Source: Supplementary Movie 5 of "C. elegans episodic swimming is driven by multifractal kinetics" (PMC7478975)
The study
The authors culture single adult C. elegans in 108 liquid-filled chambers of a microfluidic device (WormFlo), film them for days, and analyse the timing of switches between moving and inactive states in wild-type and egl-4(n479) mutants (egl-4 encodes the cGMP-dependent kinase PKG).

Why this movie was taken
It is a method check. Recordings were stored as H265-compressed video, and activity was counted as pixels whose intensity changed between consecutive frames. The animals are egl-4(n479) mutants in M9 buffer without an energy source. Upper panel: bright field (grey), numbered chambers, each 2 mm wide; worms are about 1 mm long. Changed pixels are green from compressed images and red from uncompressed tiff images; yellow is presumably their overlap. Lower panel: active-pixel counts for animal 9 (green compressed, red original), with a blue swim/rest trace; the horizontal line is apparently the 12-pixel activity threshold and the dashed line marks the current time. Frames are 50 ms apart; the clip covers about 10 s on day 1.

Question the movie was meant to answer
How does swimming activity measured from compressed images compare with that from uncompressed images?

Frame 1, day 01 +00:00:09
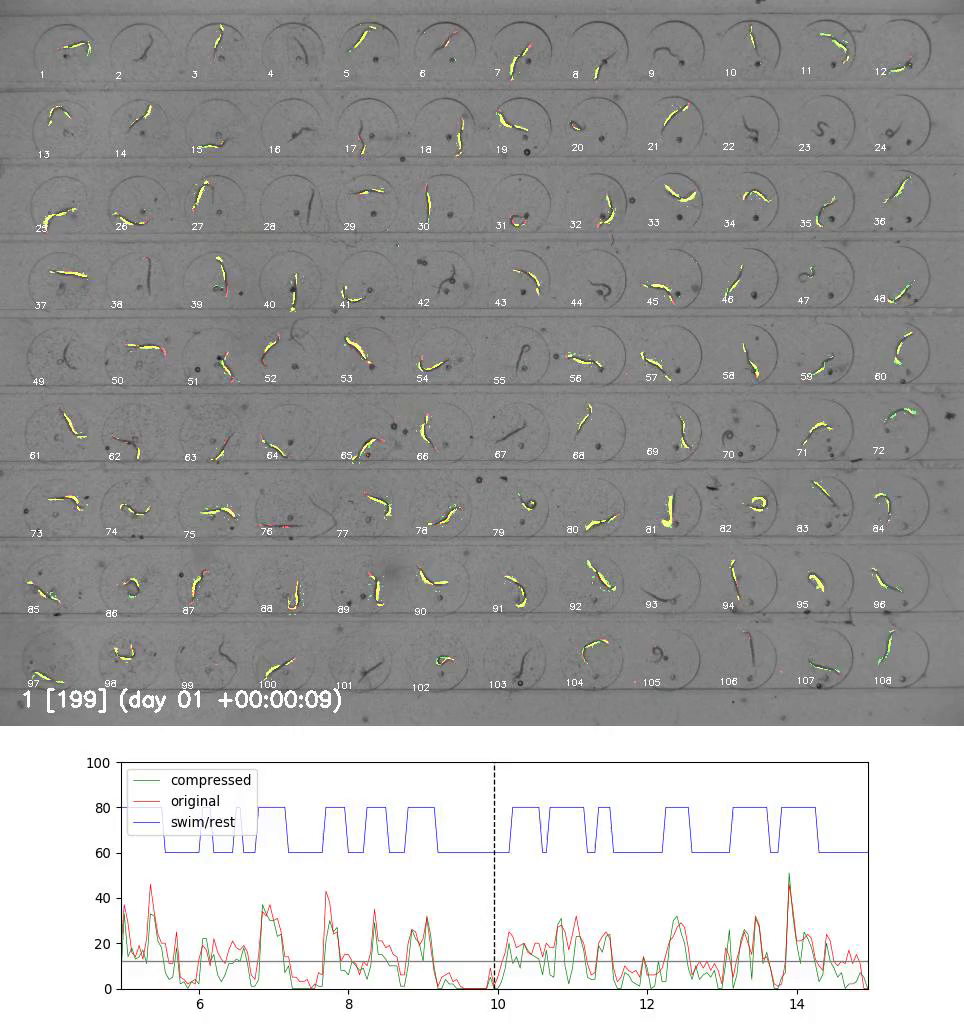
Each chamber holds one adult egl-4(n479) worm, whose body-wall muscles bend it in liquid. In C. elegans generally, excitatory cholinergic motor neurons contract one side while GABAergic neurons relax the other, and stretch feedback helps pass the bend along the body, giving roughly two swimming beats per second. Other work shows that the kinase EGL-4 (PKG) promotes quiescence during swimming, acting largely in sensory neurons, so its loss tends to favour activity [PMC2834598]. These worms have no energy source, so swimming must draw on internal stores. The test is whether compressed video still captures this movement and the pauses between bouts.

At this instant about 75 of the 108 worms are moving: changed pixels run along much of their bodies, mostly where both image types agree. Others, including 2, 23, 28 and 93, carry no marks, so they are still or moving too little over 50 ms to register. One frame cannot separate sustained quiescence from the brief slowing as a bend reverses.

The plotted counts follow the worm in the chamber labelled 10, so the plot's ID 9 apparently counts from zero. Worm 10 is at the end of a lull: both counts have stayed below threshold since about 9.2 s, longer than a typical beat, suggesting a real short pause. Its earlier sub-second swim/rest switches may partly reflect phases within the beat. Compressed counts often run lower but follow the same bursts, so weak movements near threshold are most at risk of being missed.

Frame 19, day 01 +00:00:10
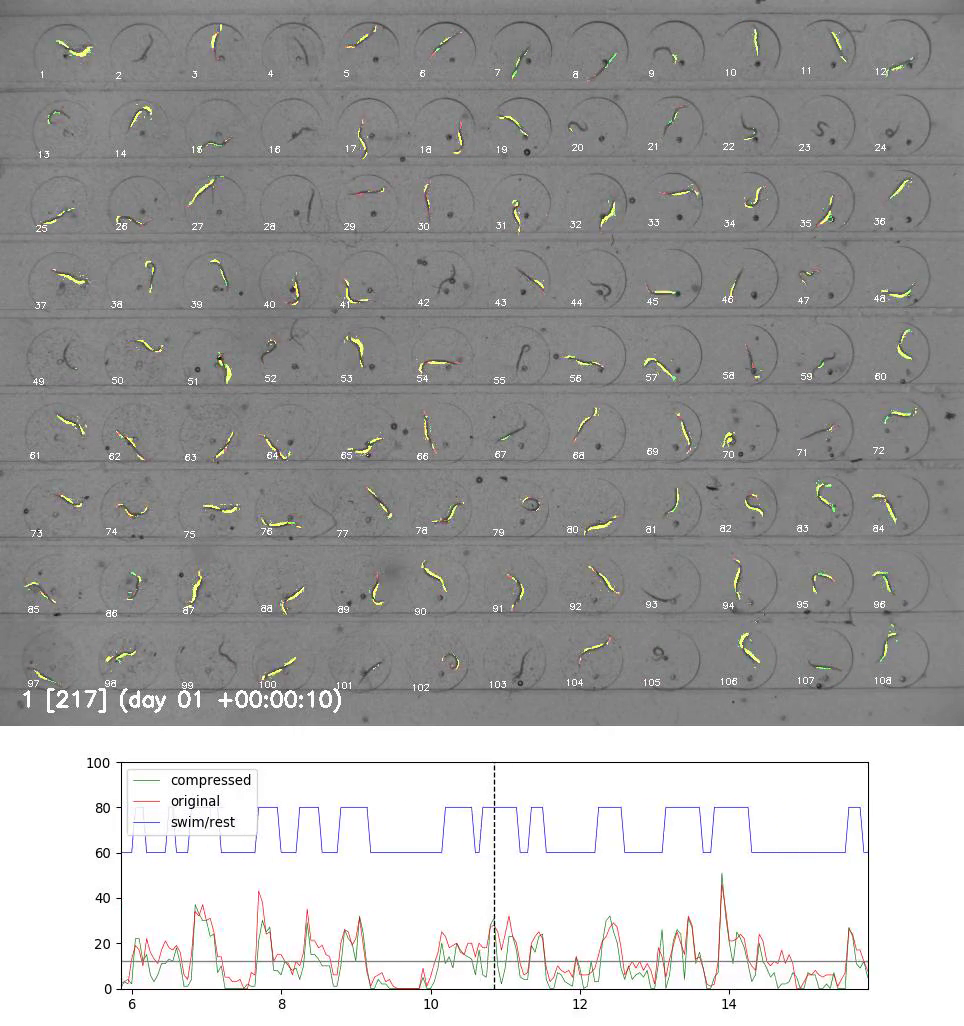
Worm 10, the plotted animal, starts a bout: after nearly a second below threshold, its nearly straight body begins to bend from one end near 10.1 s, and both counts rise. Worm 9 behaves independently. It lies still until about 10.75 s, then moves only at one end while the rest keeps its curve, so this is a local bend rather than a swimming stroke. If that end is the head, its separate motor circuit may be active while body motor neurons stay quieter, but head and tail cannot be told apart here.

Worm 106 makes a stronger transition, from almost straight and barely moving to bends along most of its body. Worms 38 and 70 also go from almost unmarked to moving, and 105 twitches for about 0.1 s inside its coil. By contrast, 2, 23, 28 and 93 hold their postures throughout, longer than a typical beat, so they are probably truly paused, even without EGL-4 function.

Worm 10's brief "rest" near 10.6 s is doubtful: only the compressed count clearly drops below threshold, so weak movement was probably missed.

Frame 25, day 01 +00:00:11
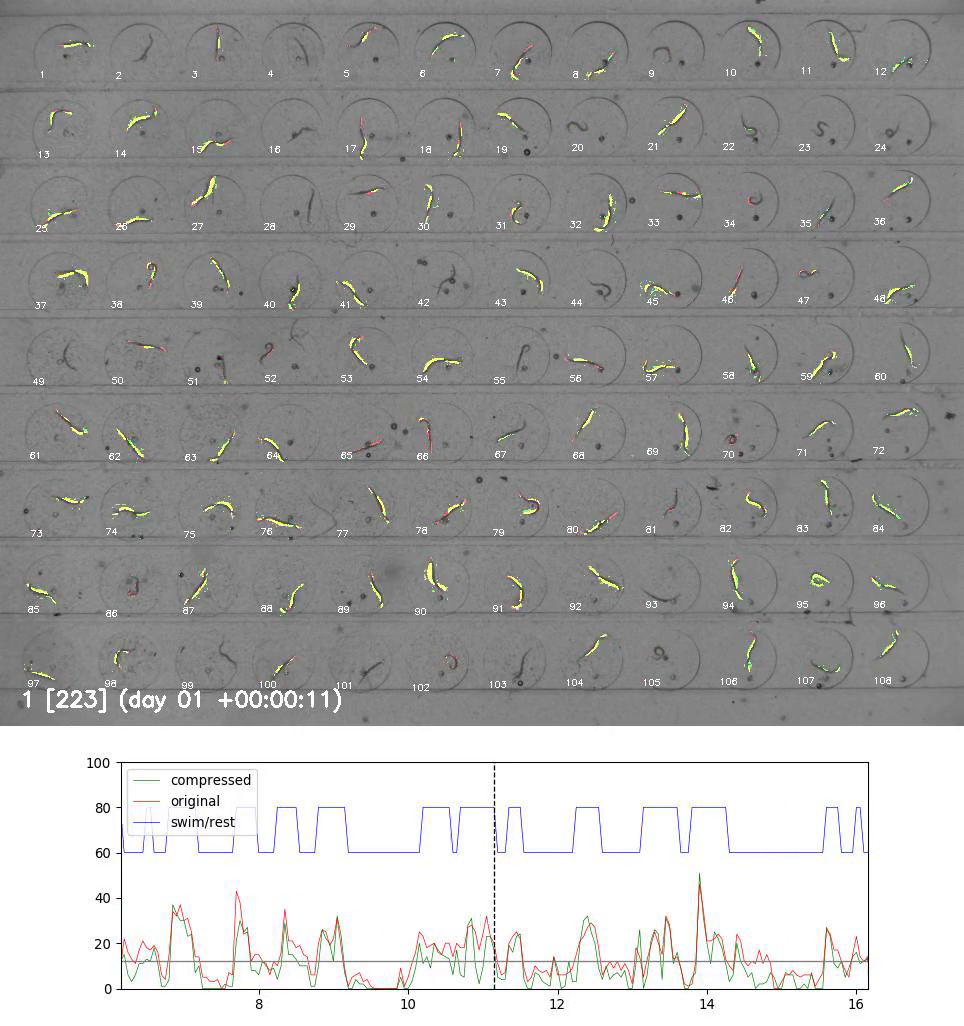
Swimming worms pass through roughly half a stroke in these 0.3 s, as expected near two beats per second. Worms 60, 83 and 106 unwind from deep curves while 37 and 43 bend, so muscle contraction is probably shifting between body regions and sides. Worm 106 is still moving, which supports its start of a bout.

Worm 105 again gives a single twitch: it stays coiled, shifts for about 0.1 s, then is still. A short burst of motor activity probably failed to recruit the swimming rhythm, so immobility here is not paralysis. Worms 2, 23, 28 and 93 still hold their postures.

Worm 10 arches as its bout continues, then slows: near 11.2 s both counts fall below threshold, and the trace ahead shows renewed movement within about 0.2 s, so this is more likely a lull within a bout than sustained quiescence. Worm 9's local bend has already stopped. Worms 34, 66 and 70 are now curled or hooked with change detected at this instant almost only in uncompressed images, probably slow movement that compression misses or registers a frame late.

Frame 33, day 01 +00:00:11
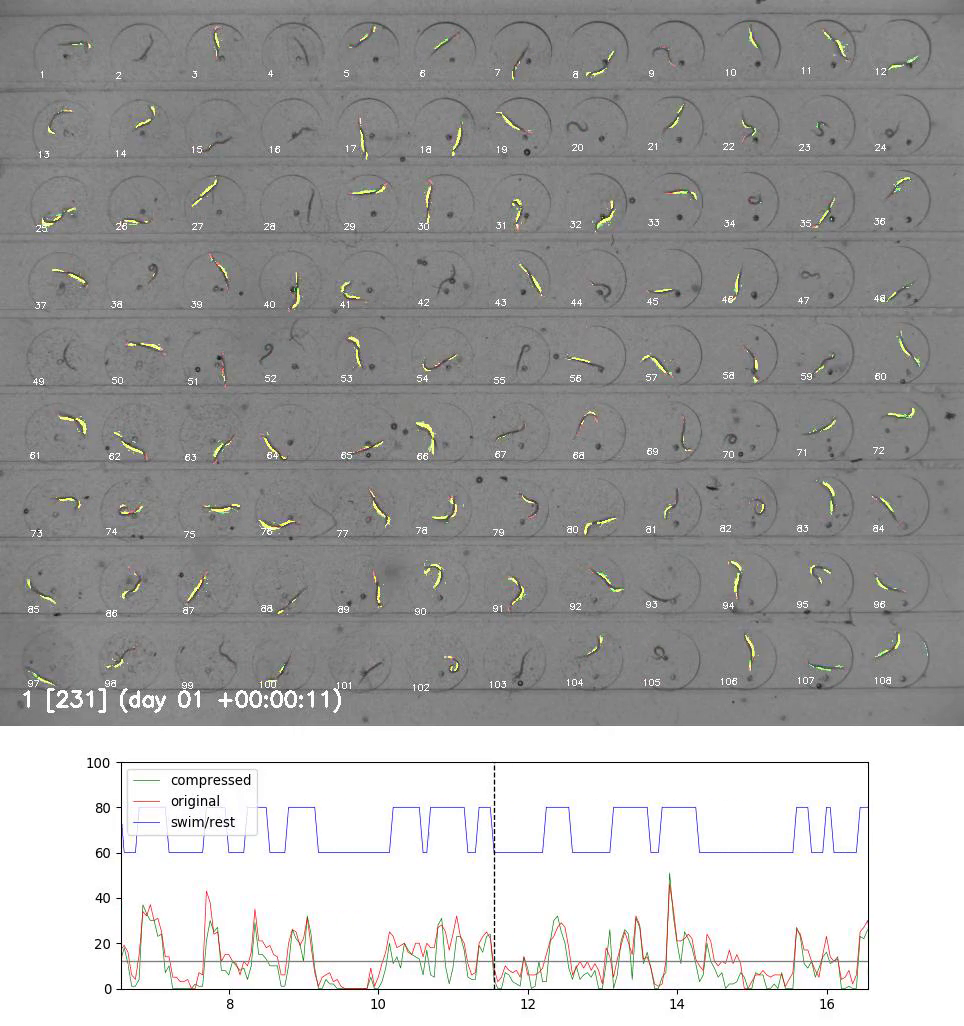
Swimming continues into the other half of the stroke: worms 37 and 43, which had just bent, straighten again. Worm 90 shows how a bend builds: its nearly straight body first hooks at one end, then curves over more of its length within about 0.3 s. This fits contraction spreading along one side, probably through motor-neuron drive and stretch feedback.

Worm 66 leaves its hooked pose with movement along most of its body, supporting a turning point within the stroke. Worms 34 and 70 remain curled and now carry almost no marks, so for them a short pause is more likely. Worm 105 twitches once more inside its coil, again without starting to swim.

Worm 10 moved for only about 0.2 s before both counts fell below threshold, so its motor drive seems intermittent, while worm 9 moves only weakly at one end. Worm 23 keeps its S-shaped posture yet is marked almost only in compressed images, so compression may also add false activity in a paused animal, though a tiny movement is possible.

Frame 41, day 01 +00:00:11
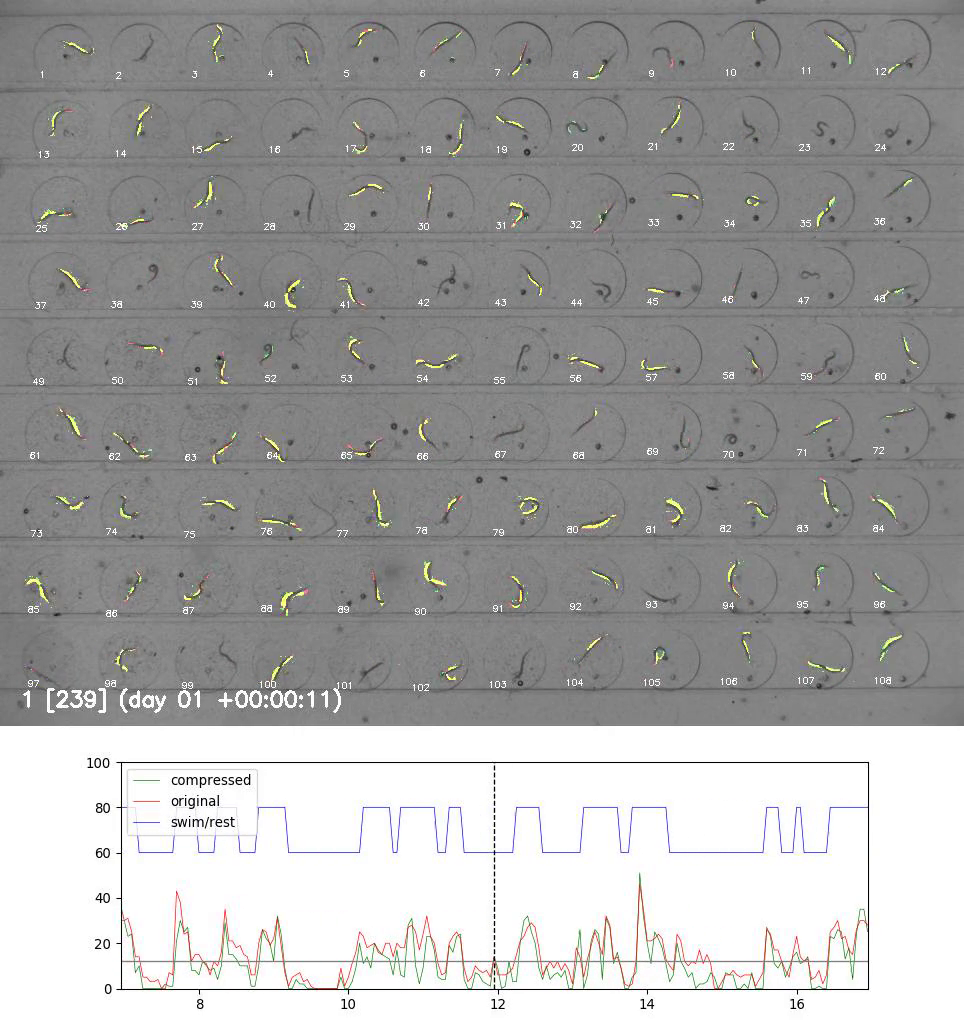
Worm 90 now completes the other half of its stroke: the arched body straightens, then bends the opposite way within about 0.4 s. Contraction has probably passed from one side's muscles to the other. This half-stroke suggests a beat nearer 1.3 per second, somewhat slower than the usual two, though one stroke is weak evidence. Worm 88 builds a strong bend from a nearly straight, weakly moving body, and worms 15 and 34 resume moving, so 34's stillness was indeed short. Worm 4 only stirs, keeping its overall curve.

Worm 105 now moves for about 0.3 s, longer than its earlier twitches, but remains coiled, so motor drive persists without yet producing a swimming stroke. Worms 2, 28 and 93 stay still.

Worm 9 moves weakly at one end and is marked almost only in uncompressed images, so compression misses this bend. Worm 10 is also quiet, moving mainly at one tip, and its counts only touch threshold near 11.95 s. Worm 23 loses its marks without changing posture, which fits false activity. Compressed-only marks also appear on worm 20, but its S shape is slowly changing, so they may reflect movement too slow to register between uncompressed frames.

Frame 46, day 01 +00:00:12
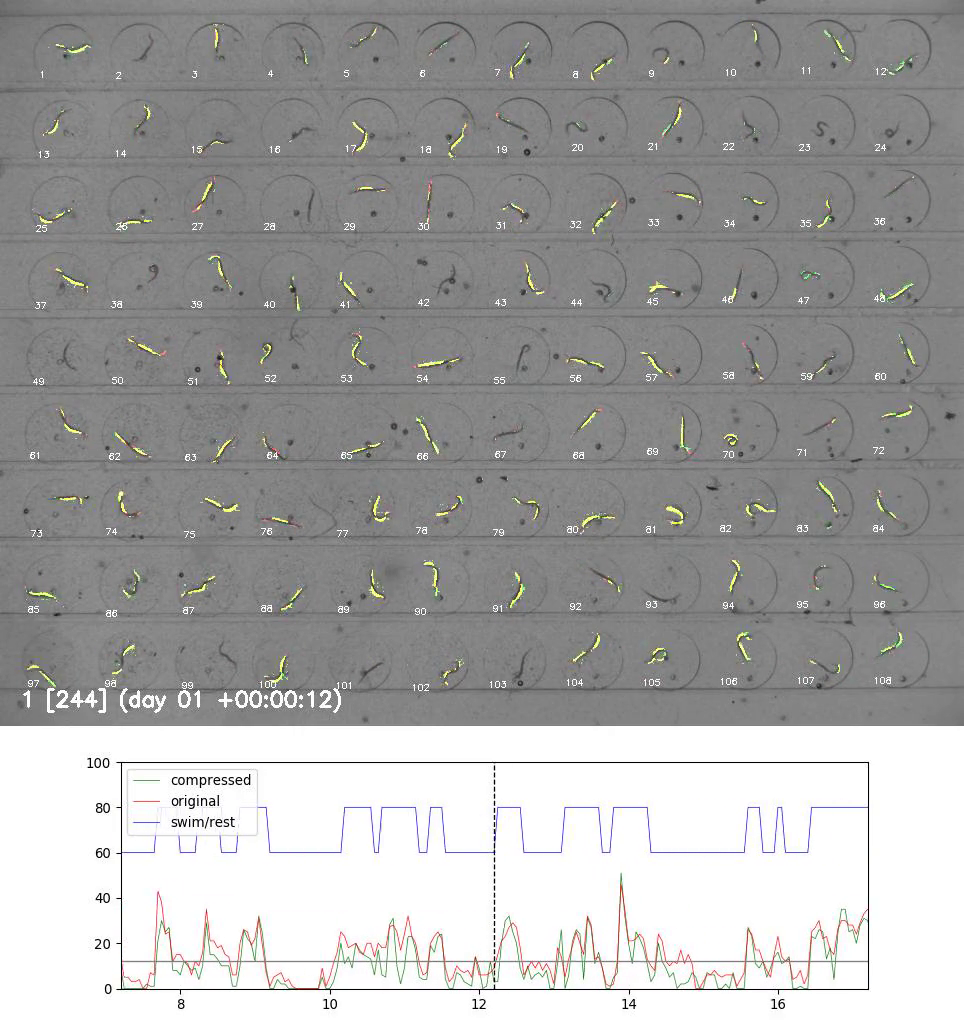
Worm 90 keeps its rhythm going: its deep bend straightens within about 0.1 s, then a new bend of opposite sign starts at one end by the close of the interval. Contraction is probably switching sides again, with the new wave starting at that end. This strengthens the case for a repeating stroke. Worms 40, 66 and 88 likewise unwind strong curves.

Several quiet worms become active. Worm 69 moves along most of its body, and worm 97 goes from almost unmarked to moving. Worm 70 starts moving without uncoiling, much as 105 did, while 105 itself now loosens its coil, perhaps as its motor drive reaches more of the body. Worms 2, 23, 28 and 93 keep their postures.

Worm 9 swings one end inward for about 0.15 s while the rest stays curved, again a local bend, now seen in both image types. Worm 10 bends only weakly as a scored lull of about 0.7 s ends. Worm 47 gains compressed-only marks before any clear posture change, so they could be false activity or the first sign of a slow movement.

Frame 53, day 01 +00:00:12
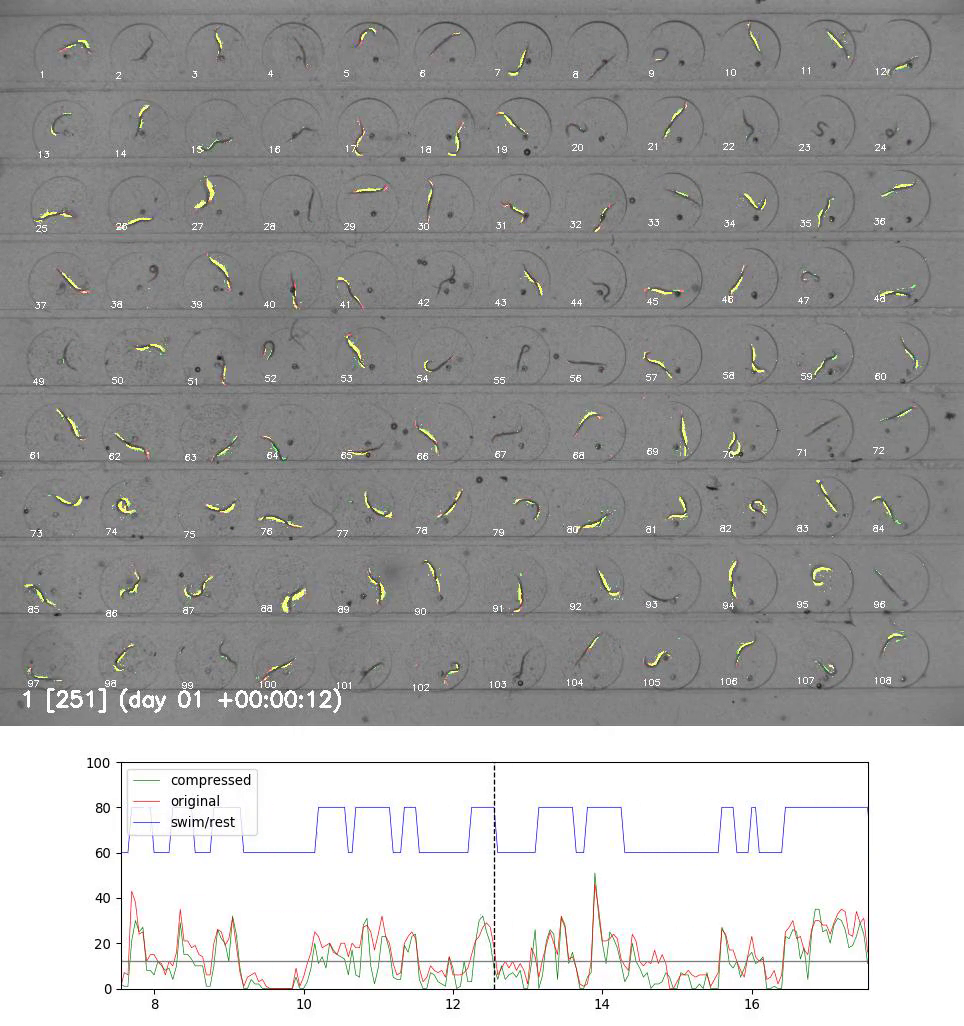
Several worms now turn isolated movement into larger bends. Worm 105 opens from its coil into a moving S shape and worm 70 unwinds into a hook, so motor drive now probably reaches enough muscle to change their overall posture. This extends 105's earlier sequence of failed twitches. Worm 95 also goes from nearly still to strong movement while curled, whereas 74 and 82 tighten into coils, so a coil is not itself a sign of rest.

Worm 90's bend shifts along the body and then unwinds, continuing its stroke. Worms 8, 56 and 96 lose movement, though too recently to call quiescent. Worms 2, 23, 28 and 93 remain still.

Worm 10 makes a short burst of about 0.35 s, seen in both counts, while worm 9 closes its hook towards a loop with only weak marks. Worm 47 changes shape as its marks come and go, so its movement is real but slow. The unmoving worms 99 and 101 gain compressed-only marks together; such synchrony probably reflects video coding rather than muscle activity.

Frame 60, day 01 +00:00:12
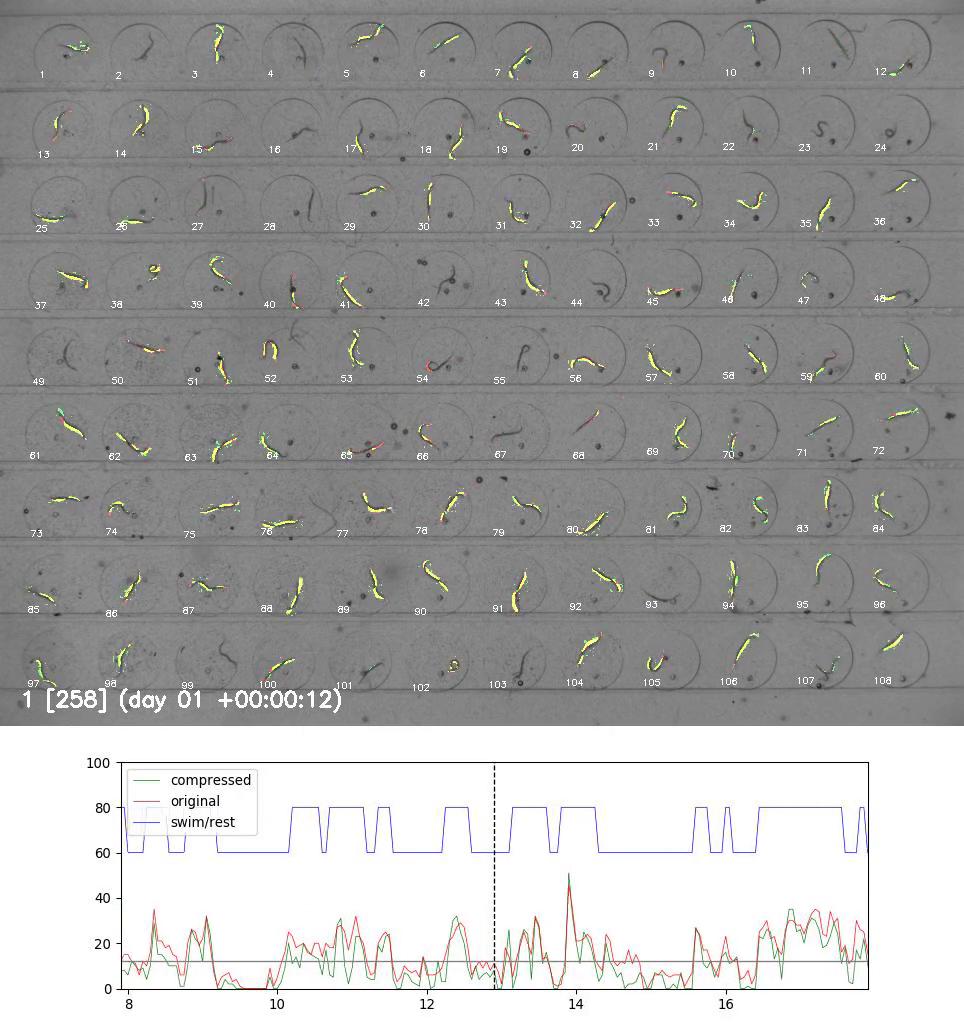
Swimming restarts in worms 8, 56 and 96: within about 0.35 s, 56 and 96 go from nearly straight to visibly bent, so their stillness was only a brief lull. Worms 38 and 71 also become active and 6 flickers on and off, while 11 and 27 lose movement. Switching in both directions suggests that each animal's motor drive rises and falls independently.

Coiling is now shown to be reversible: 74, 82 and 95 open into hooks or arcs, probably as contraction relaxes or moves elsewhere. Worm 102 instead closes into a small ring while still moving. Worm 90 arches more deeply, straightens, then bends the opposite way at one end, extending its repeated side-to-side strokes.

Worm 10 rests by score, but its uncompressed count hovers just below threshold and it is seen bending weakly, unlike the near-zero lull before 10 s. "Rest" here therefore includes weak movement as well as true stillness. Worm 9's loop reopens into a hook with few marks. Worms 2, 23, 28 and 93 hold their postures; 99 loses its compressed-only marks without moving, supporting a coding artefact.

